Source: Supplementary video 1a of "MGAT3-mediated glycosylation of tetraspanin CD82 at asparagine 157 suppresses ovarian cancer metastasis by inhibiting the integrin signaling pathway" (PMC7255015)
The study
The authors make stable lines of the human ovarian cancer cell line ES2 carrying an empty vector (MCS), Flag-tagged CD82, or CD82 with glycosylation-site asparagines changed to glutamine (such as N157Q), and compare the behaviour of the lines in culture and in mice.

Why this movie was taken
It is one of three movies (1a to 1c) for the cell-tracking assay on control, CD82 and N157Q ES2 cells. From the order in the text this one is probably the empty-vector control, but neither the caption nor the frames say so. Single-panel bright-field view, no fluorescent reporter. The coloured dots and lines are overlays, apparently from manual tracking of selected cells (ImageJ MTrackJ); colours only tell tracked cells apart. The methods give one image every 5 min over 4.5 h, but the file has 114 frames, so the real interval is uncertain. No clock or scale bar is visible.

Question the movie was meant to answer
How do individual cells of this line move over time, how far and how fast, for comparison with the other two lines?

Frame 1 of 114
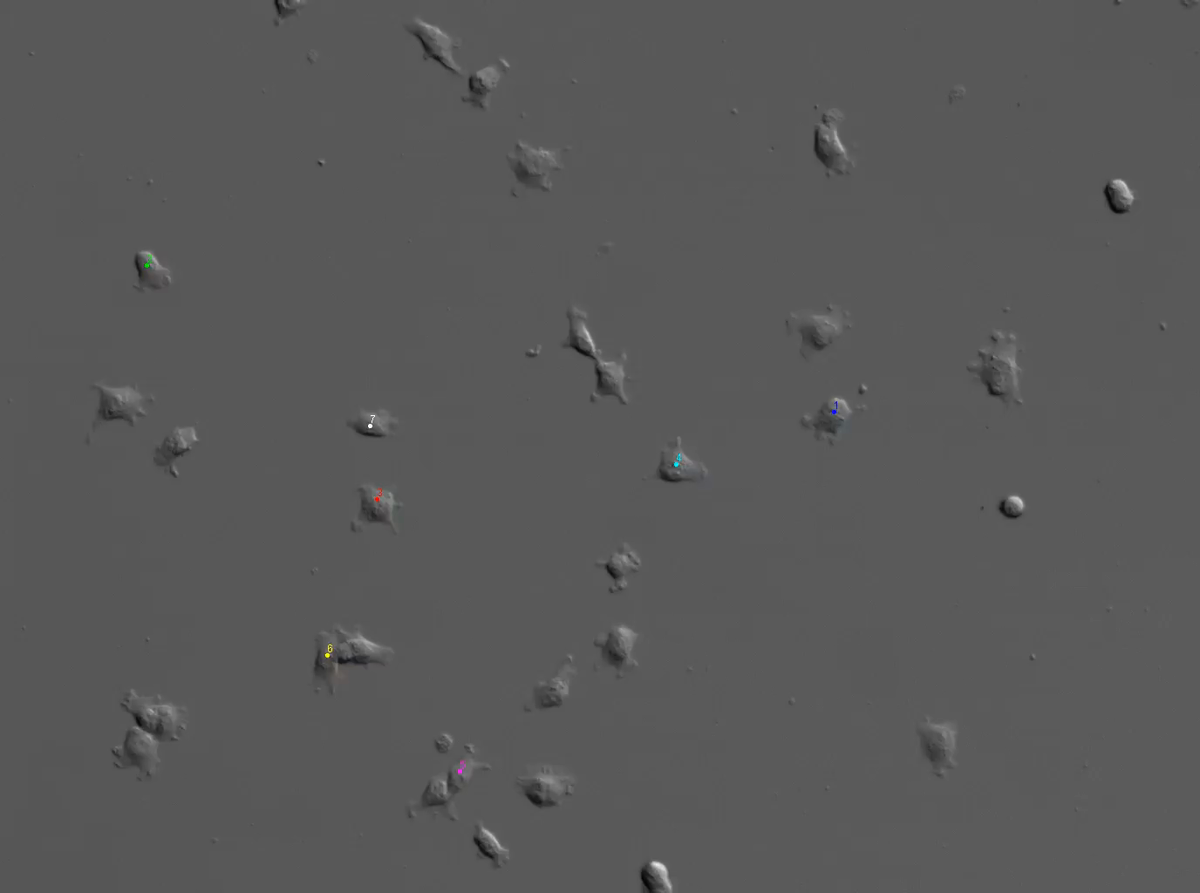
These ES2 ovarian cancer cells sit sparsely on a flat surface, so most must crawl as individuals. Such a cell normally moves by pushing out its edge with actin polymerisation, gripping the substrate through integrins, and pulling its rear forward with actomyosin contraction. CD82 is a tetraspanin, a membrane organiser that in other cells gathers integrins and growth-factor receptors into complexes, alters their signalling and trafficking, and often restrains migration. N-linked sugars on CD82 could change those partnerships, which is why the study compares vector, CD82 and N157Q lines. This line is probably the vector control, a baseline for how far and how fast these cells move.

At the start, most cells are attached and partly spread: their bodies are low, with short spikes, small lobes and a few tapered tails. Many, such as cell 3, extend processes on several sides, so they have no clear front yet; a few are elongated and look more polarised, though one frame cannot give direction. Several cells touch in pairs, either neighbours that met or daughters of a recent division. A few are compact and rounded with steep edges, meaning weak attachment, mitosis or dying; later shape should tell. The seven numbered cells have only starting points, so speed and persistence are still unknown.

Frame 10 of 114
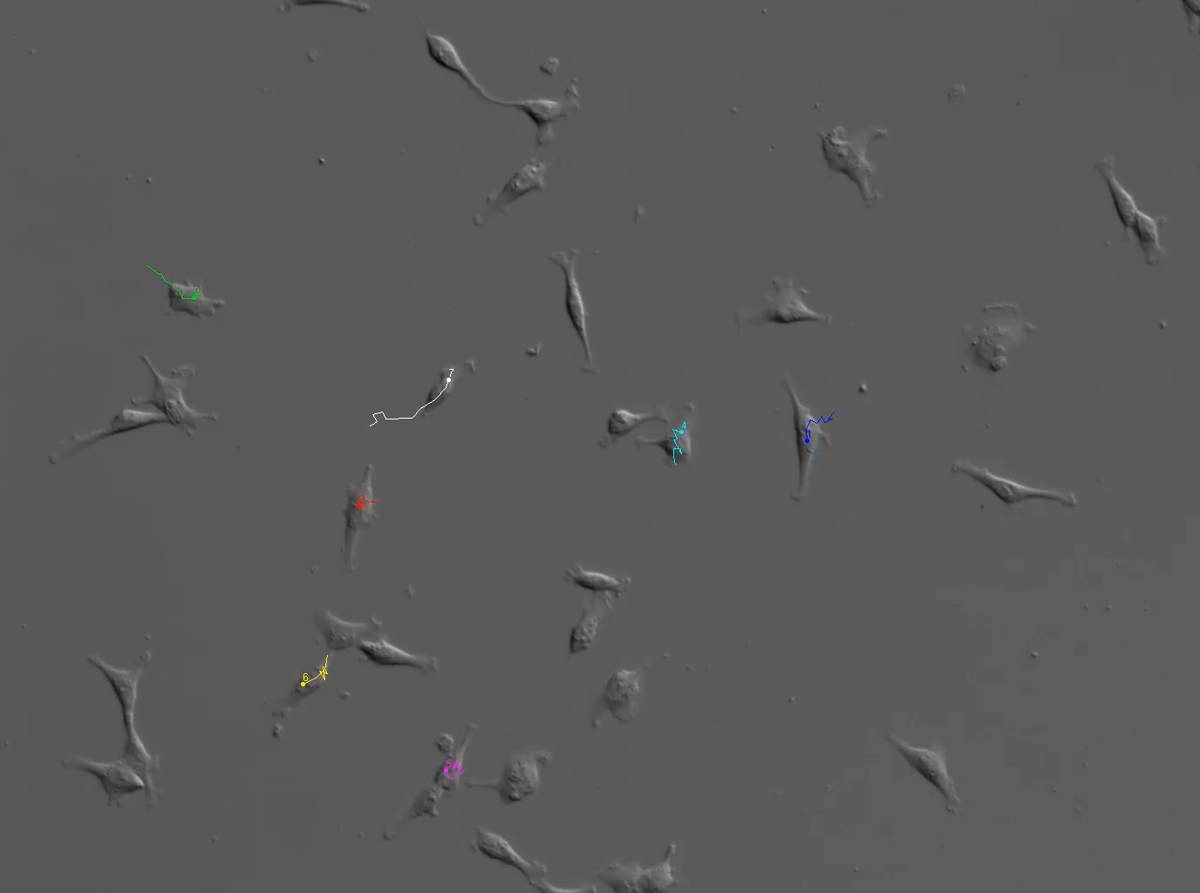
These ES2 cells are polarising: many have swapped processes on all sides for two opposed ends, and the typical length-to-width ratio rises from about 1.5 to 2.2, probably as actin protrusion narrows to a few sites while actomyosin contraction draws in the flanks. Cells 1 and 3 are now two-ended spindles, yet they have moved only about 0.7 and 0.3 of a starting cell length, so elongation alone does not produce travel. A two-ended cell may pull against itself until one end lets go. Cell 7 seems to have broken that symmetry, since after a few back-and-forth steps it moves steadily about one and a half cell lengths; cell 5 stays near its start.

Contacts are short-lived: the central pair parts between frames 3 and 4, and one partner then reaches cell 4. The upper pair draws apart but stays joined by a lengthening strand, either a stretched adhesion or a persisting post-division bridge.

The rounded cells soon flattened and put out processes, so dying is unlikely. One now looks like two bodies, suggesting division; the others could be post-mitotic or freshly attached.

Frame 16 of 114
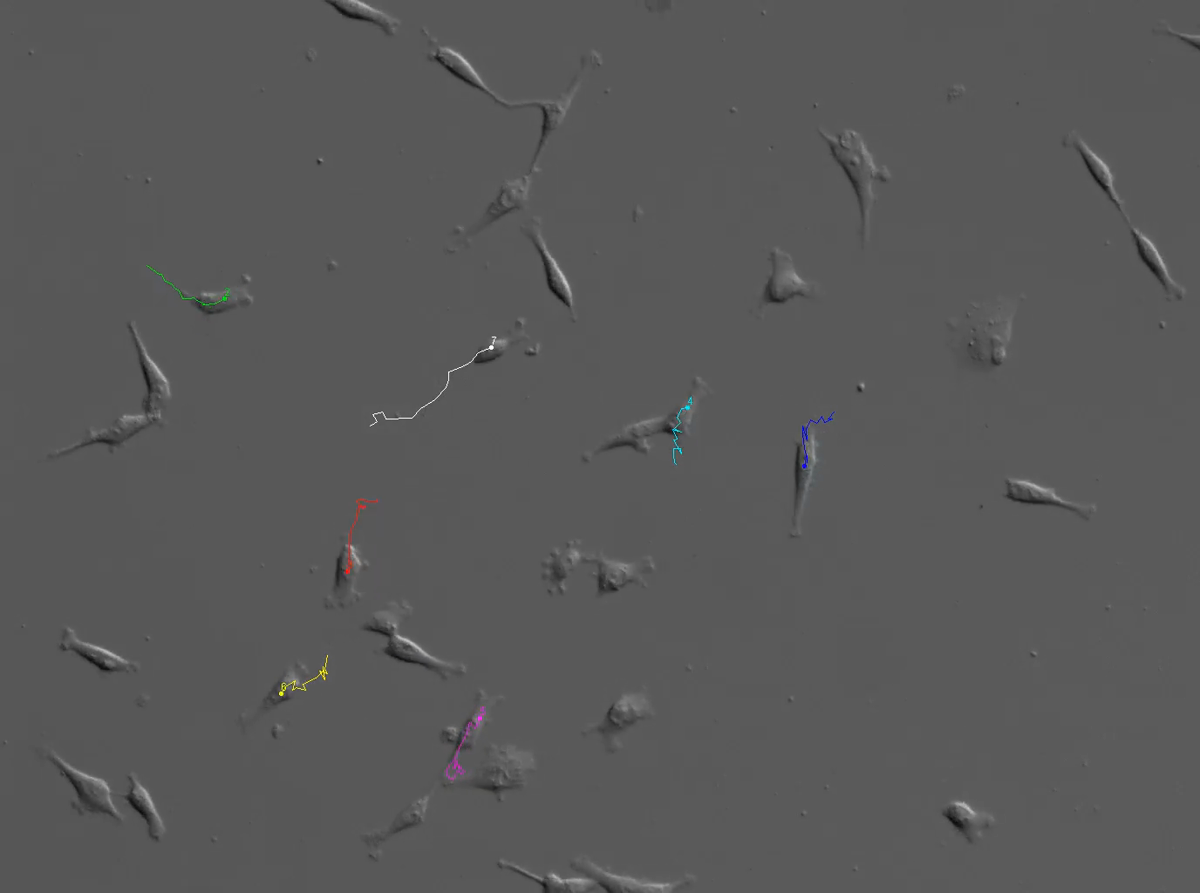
These ES2 cells are now turning polarity into travel, and the limiting step looks like release of the rear. Cell 3 pulled in its upper process between frames 10 and 12 and has since moved a little over one cell length toward its other end. Cell 1 held both ends through frame 14 and hardly moved; its upper process pulled in by frame 15 as the body began to shift the opposite way. Both support the idea that two gripping ends stall a spindle. An untracked spindle farther from the centre let go at about the same time and shortened. Such abrupt shortening suggests stored actomyosin tension released as rear adhesions failed. Cell 5, earlier stationary, leaves its neighbour and moves about a body length, while cell 7 keeps its direction but slows.

Links between cells yield differently. In the lower-left cluster a strand parts between frames 11 and 12; the upper cell becomes compact, then re-elongates, and three separate cells result. At the far upper right, two touching bodies pull apart on a thin strand, either a post-division bridge or a stretched adhesion. Cell 4 stays attached but protrudes away from its partner.

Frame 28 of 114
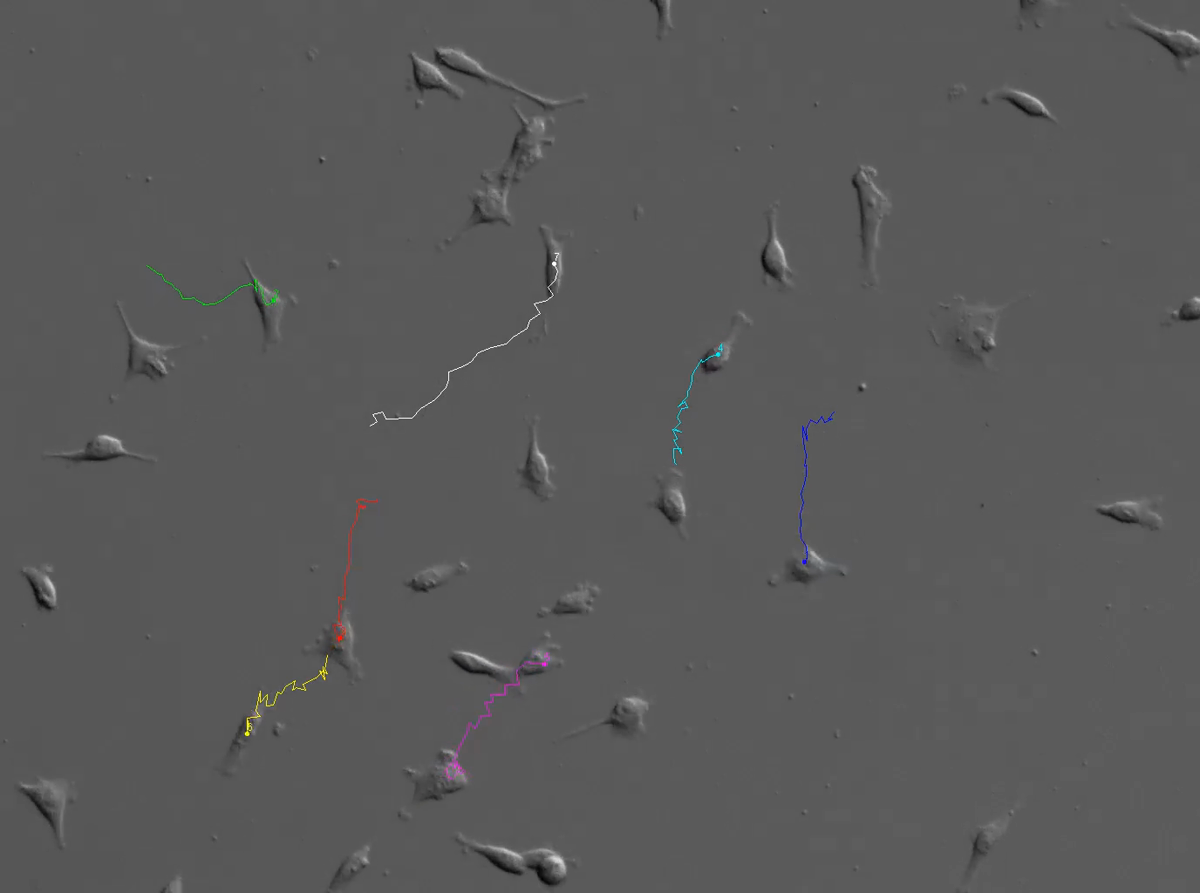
These ES2 cells are shedding their neighbours and travelling singly, and losing a link sometimes frees movement. Cell 4 creeps forward on a jagged path while its partner is attached; the partner detaches around frames 20–22 and heads the opposite way, and cell 4's path becomes smoother, though its pace rises only slightly (about 0.07 to 0.09 of a cell length per frame). That link therefore did little to hold it back. The far upper-right pair has lost its strand by frame 18, and its cells also diverge. Near cell 5, a strand holds until frame 24 and is gone by 26: the spindle shortens toward cell 5 and the other body crawls off. This fits stored tension being released as an adhesion failed.

Steering varies. Cells 1 and 3 keep nearly straight paths, probably with one front dominating, though cell 1 now extends processes sideways, perhaps losing its axis. Cell 7's slowing was brief; it becomes triangular, then elongates along a new, turned path. Cell 2 also re-elongates across its old direction. The broad cell on the right stays put, so spreading alone does not produce travel.

At the bottom, one cell of a small group has been spherical since about frame 24, possibly entering mitosis; no division is visible yet.

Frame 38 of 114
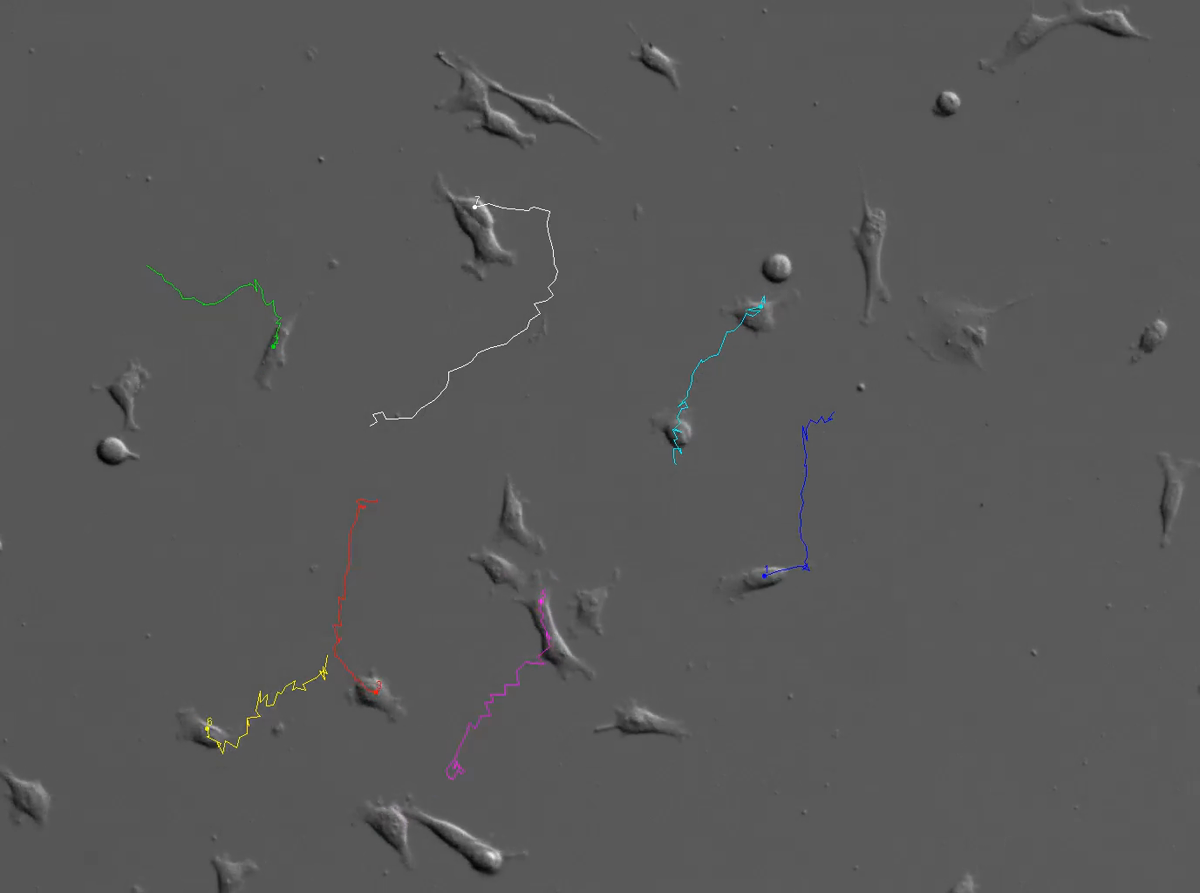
These ES2 cells now combine steering with shape changes suggesting mitotic entry. Three cells become near-spheres: one beside cell 4 is round by frame 35, one at the upper right and a spindle at the left by frame 38, the last still trailing a stub. Loss of substrate adhesion with cortical stiffening is typical of mitotic rounding, though detachment or death could look similar. The bottom sphere has gone further: between frames 29 and 30 it constricts into two lobes, each smaller than the sphere, which persist through 34. That fits cytokinesis, although the daughters then overlap a neighbour and their separation cannot be followed here.

Cell 1 does lose its axis: it stalls with opposed side processes, then one withdraws between frames 34 and 35 and it moves off about perpendicular to its old path, again pointing to release as the limiting step. Cell 3 turns too, and cell 4's former partner reverses.

Contacts also re-form. Cell 7 turns sharply as it meets a cluster and stays pressed against it, while cell 5's neighbour draws alongside until their outlines merge. Fusion need not be involved; overlap or close alignment is likelier.

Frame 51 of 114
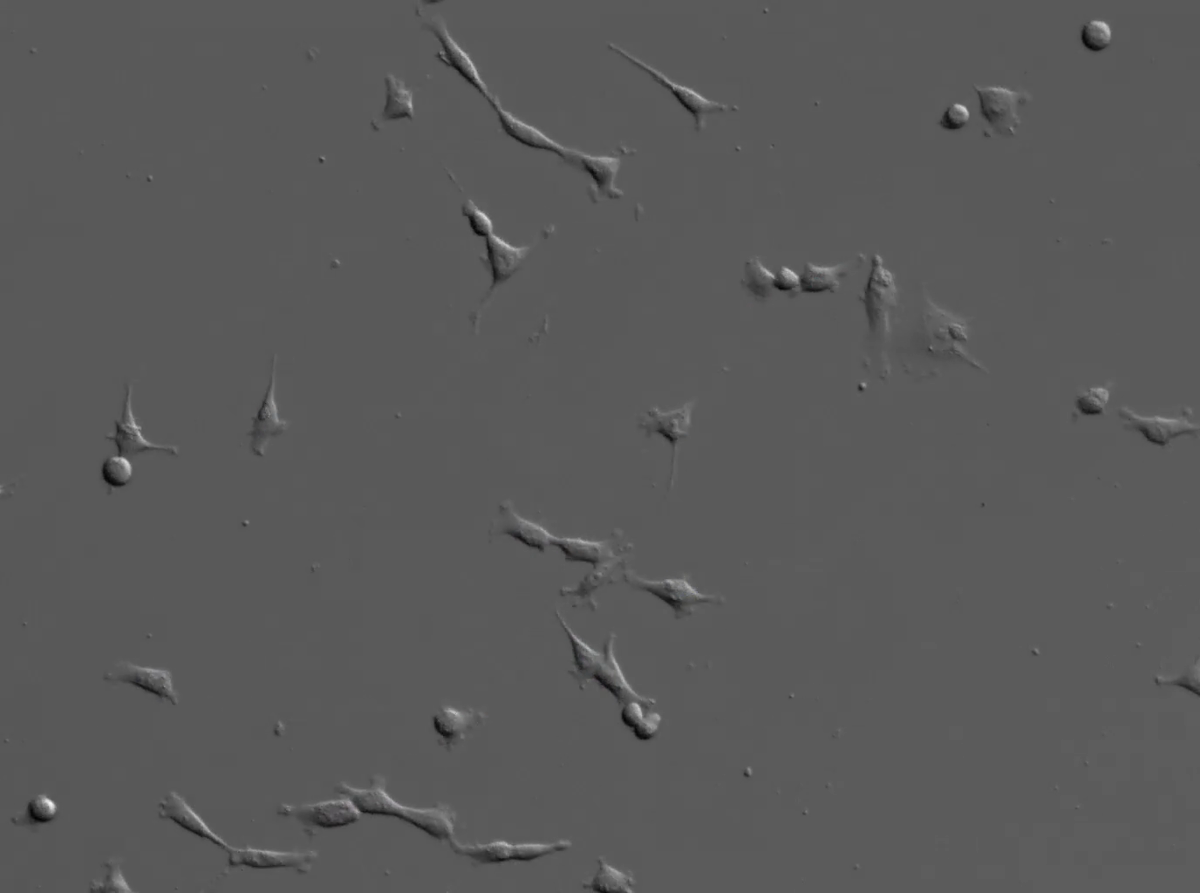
Several of these ES2 cells now prove to have been rounding for mitosis: they draw in their edges, divide and begin to grip the surface again. The sphere beside cell 4 cleaves between frames 43 and 44; by 51 one daughter has spread and the other is still round, next to cell 4. An isolated sphere near the left edge cleaves between 46 and 47, and a spindle below cell 5's cluster, round by 42, is a doublet at 50. In cell 7's group a swollen oval cell divides between 46 and 47 while still tethered at both ends, never becoming a full sphere, and its daughters lie along the line of those tethers; the pull may have set the division axis. The earlier left and upper-right spheres remain single, so delayed mitosis or detachment is possible for them.

Cell 5 and its neighbour slide along each other, then separate by 49, arguing against fusion. Cell 5 then links with other cells, and cell 1 reaches this cluster and touches it. Cell 7 crawls away from its group; the thin strand behind it is free by 49 and shortens toward the daughter left behind.

The overlays are absent at 51, so cell identities there rest on position continuity.

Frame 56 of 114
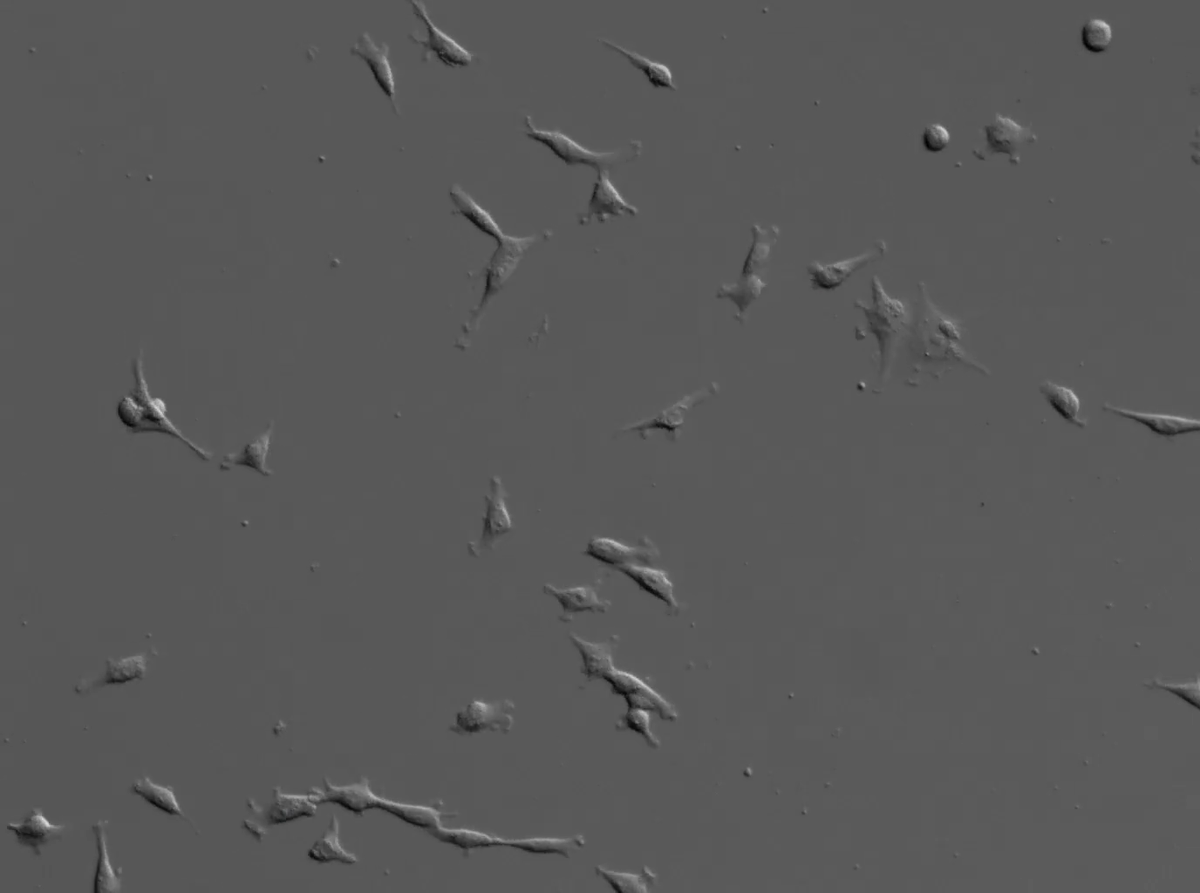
These ES2 cells are completing divisions and restoring adhesion at different speeds. The sphere beside a branched cell at the left, probably the one left unresolved earlier, shifts onto that neighbour's body by frame 53 and cleaves between 54 and 55, resolving it as delayed mitosis rather than detachment. With so little grip, it was probably dragged there by its neighbour. The doublet below cell 5's cluster holds until about 54, then one body flattens along its neighbour while the other puts out a process. Beside cell 4, the round daughter flattens against its sister while cell 4 moves off. The bottom-left pair is uneven: one daughter spread within a few frames of cleaving, while the other sits round on top of it until about 56, so sisters need not regain grip together. The upper-right spheres stay round and unresolved.

Strands give way in several groups: the lower-left pair parts by 52, while the upper chain and the central group each lose a link by 55. The freed cells shorten, consistent with released tension, and the central one then re-elongates along a new axis. Release thus recurs across the field, although the bottom chain stays in contact.

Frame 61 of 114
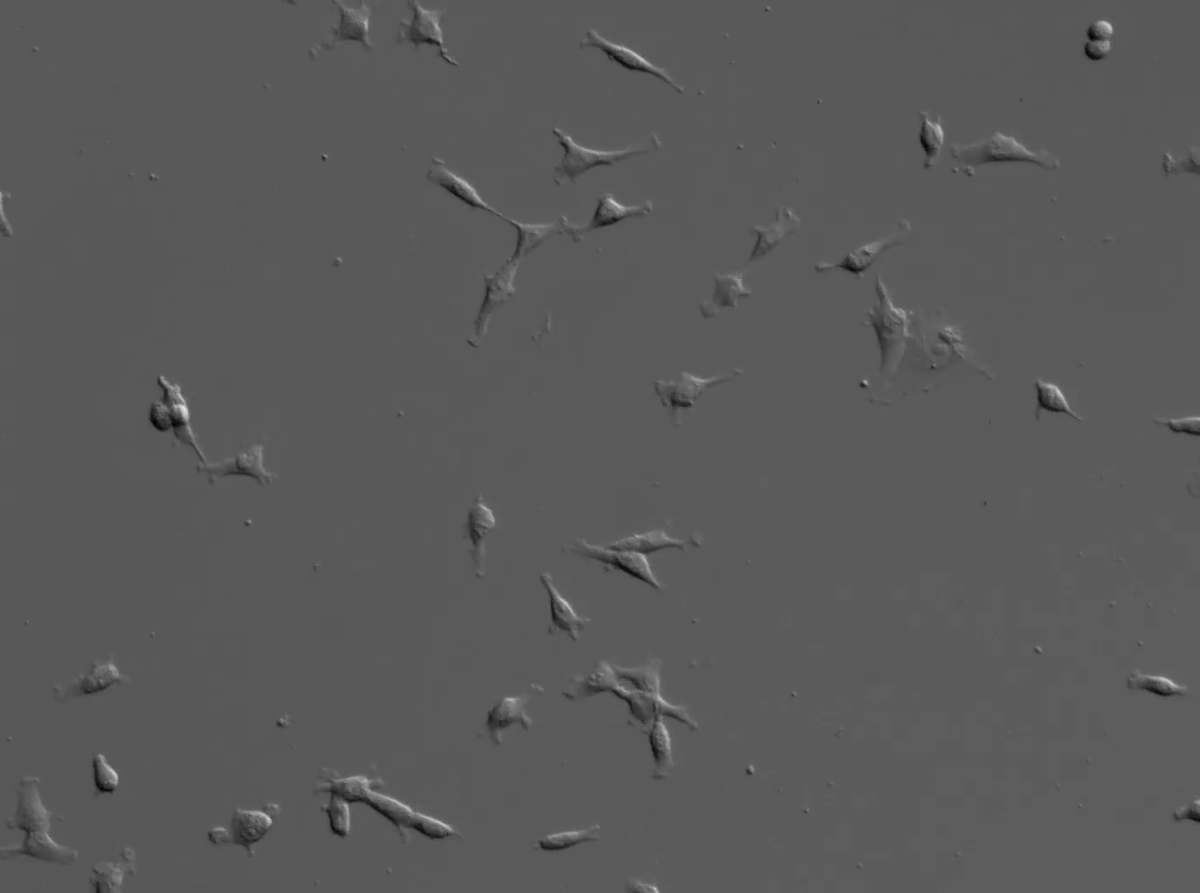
These ES2 cells are sorting true mitoses from temporary rounding. The farther upper-right sphere cleaves between frames 56 and 57, resolving it as mitotic, probably when an actomyosin ring closes; its daughters are still round at 61, so regaining grip takes longer than cleavage. The other upper-right sphere tapers from 59 and respreads as one cell without a visible division, showing that rounding alone does not prove mitosis. At the left, the daughters also stay round on their neighbour, whose upper process collapses between 60 and 61 while its lower process meets another cell, perhaps because that end now holds better.

The bottom chain finally breaks: its far-end cell leaves by 58 and the opposite end cell by 59, while a cell below joins. In the upper group, the triangular cell leaves one partner and reaches the branched group by 61. Contacts therefore turn over, with release at one site and attachment at another, rather than building a stable sheet.

